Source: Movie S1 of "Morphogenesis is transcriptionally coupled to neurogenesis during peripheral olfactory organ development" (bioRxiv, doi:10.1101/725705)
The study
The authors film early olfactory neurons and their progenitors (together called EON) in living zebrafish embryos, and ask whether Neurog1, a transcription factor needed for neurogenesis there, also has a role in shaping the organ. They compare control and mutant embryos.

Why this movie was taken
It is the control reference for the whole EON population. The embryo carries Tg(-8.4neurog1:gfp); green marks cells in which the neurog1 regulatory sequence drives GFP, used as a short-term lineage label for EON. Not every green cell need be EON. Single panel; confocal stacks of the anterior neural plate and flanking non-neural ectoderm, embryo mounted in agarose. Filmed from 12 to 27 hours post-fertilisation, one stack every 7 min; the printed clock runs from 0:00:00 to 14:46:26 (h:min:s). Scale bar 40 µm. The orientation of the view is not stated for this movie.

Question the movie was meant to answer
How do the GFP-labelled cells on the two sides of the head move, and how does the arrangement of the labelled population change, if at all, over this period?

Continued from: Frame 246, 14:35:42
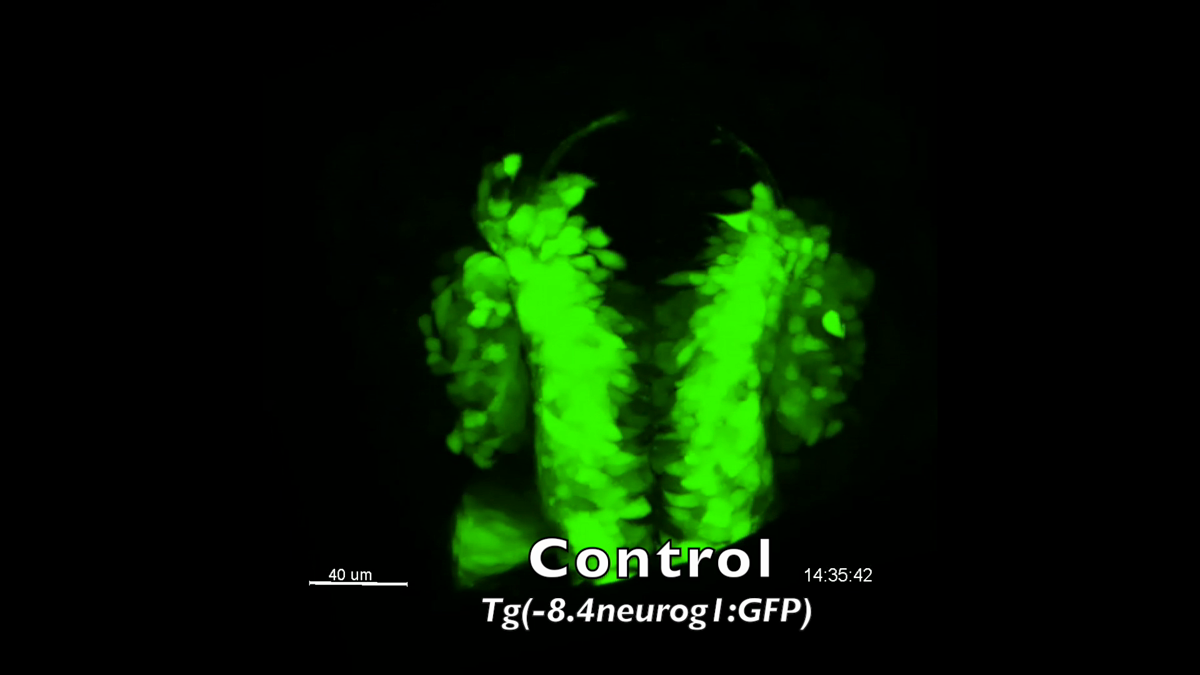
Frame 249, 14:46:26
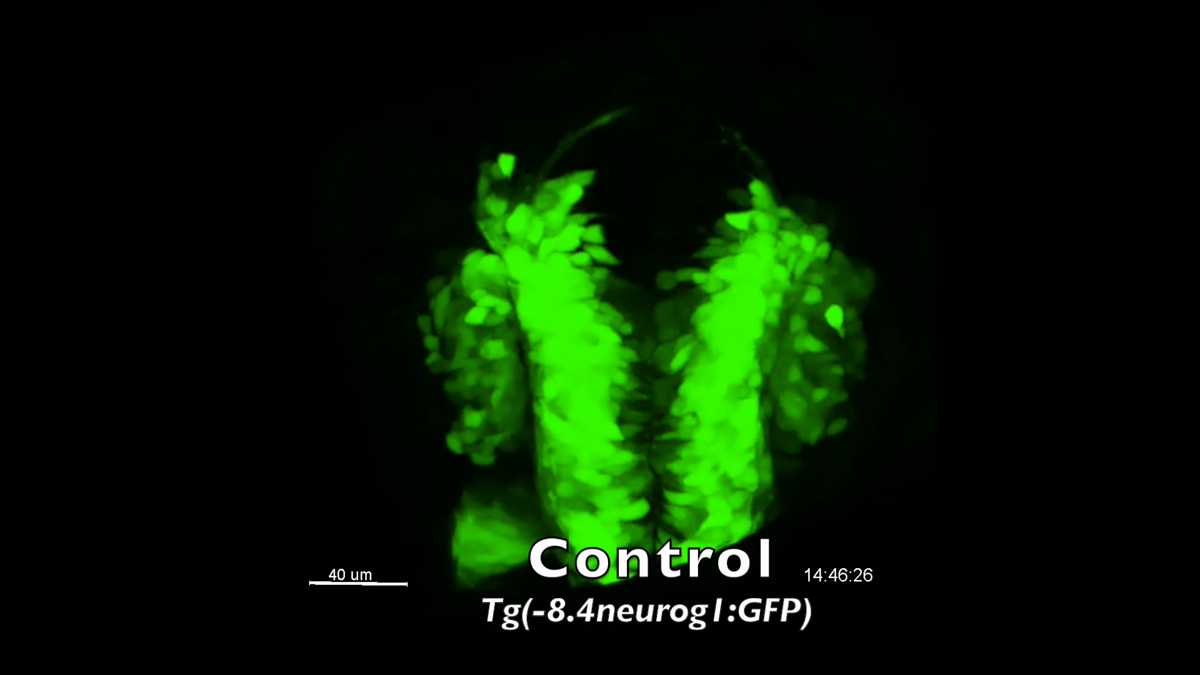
The olfactory groups keep their assembled shape over these last 11 minutes: both stay compact ovals roughly 90 µm long, while single cells adjust in place. The bright right-hand placodal cell shifts only 2-3 µm forward and keeps a short tail behind it, so it is still motile or changing shape within a settled group.

The forward brain is livelier. One wedge cell on the right withdraws its pointed process from the midline and becomes blunt, while left-hand neighbours become more angular. Farther back, a tapering right-hand cell now ends beside a faint rounded cell near the midline. That could be apical rounding before mitosis, but no division follows. The arc's middle remains faint, so a continuous commissure is still unproven.

Overall, this control shows two long strips condensing along their length from both ends, toward the middle of the future organ: posterior cells draw forward mainly in the first five hours, when many are still dim, and anterior cells move back mainly between about 5:30 and 11:00. The placodes do not approach each other: their facing edges are now about 100 µm apart, as the labelled brain fills and widens between them.

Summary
Early olfactory progenitors arise beside the neural plate and switch on neurog1. Other work shows that they assemble by movement, and that Cxcl12a/Cxcr4b signalling is required [PMC5561127]. Here, at 12 hpf, labelled cells form two thin, loose strips about 75-80 µm long. Until about 3:40 posterior cells draw forward, but whole-embryo drift and rising GFP obscure this, because newly detectable cells lengthen the groups to 105-110 µm or more. Between 3:41 and 5:32 cells converge modestly from both ends. From 5:32 to 9:03 anterior cells travel back toward the main groups while the posterior ends move little. The strips become broader, denser ovals. A last bright anterior straggler joins on the right by 10:54, and from 12:45 to 14:46 the groups stay about 90 µm long while individual cells still rearrange.

Meanwhile, probable forebrain neuroepithelial cells medial to a sharp boundary switch on GFP from soon after 2:00 and form dense bands by 9:03, presumably as newborn neurons accumulate basally. From about 10:30 a probable axon grows around the front of the brain at roughly 50 µm/h and crosses the midline at about 12:00.

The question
The movie answers clearly for overall arrangement and partly for cell movement. On both sides, strips (0:00, 3:41) become compact ovals (9:03, 12:44). Cells converge along the strip toward the middle of the future organ, from both ends but at different times. Posterior, often dim cells move forward first, mainly before about 5:00; one left straggler advances about 14 µm from 2:15 to 3:41. Anterior cells move backward later, about 25-30 µm from 5:32 to 9:03 on the right, and shift laterally as they join. The groups do not approach the midline; their facing edges go from about 70 to 100 µm apart as the brain widens. Few cells can be followed by GFP alone, and late GFP onset, a 12-15 µm early drift and projection blur the early period and exact distances. One control embryo cannot show what Neurog1 or chemokine signalling contributes.

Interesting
1. Some left placodal cells near the posterior end break into bright fragments that vanish, from about 5:50 and again from 7:20 to 8:30; small round bodies also appear beside the right group at about 3:30-4:00. This could be apoptosis with clearance, either developmental or caused by imaging. In other embryos few cells die and blocking death does not alter the placode's shape [PMC5561127], so it is unlikely to drive compaction. Death is likely; its cause is unknown. Test with a live caspase or annexin V reporter, a macrophage label and unimaged siblings.

2. Thin processes arc around the front of the brain and meet by about 12:25; the left side then thickens while the middle fades and the right stays thin. They could be pioneer commissural axons with followers, for example from the telencephalic cluster that builds the anterior commissure [PMC6372587]. I am fairly confident they are axons, but not of their source or lasting continuity. Test by sparse membrane labelling or photoconversion of placodal versus forebrain cells, with acetylated-tubulin staining.

3. A lateral patch behind the left placode brightens slowly from about 7:45 and faster after 11:30. It could be trigeminal ganglion, optic tissue or another neurog1 lineage; its identity is very uncertain, and the right counterpart may lie outside the view. Test with a wider field, islet1 and retinal markers, and backward tracking.

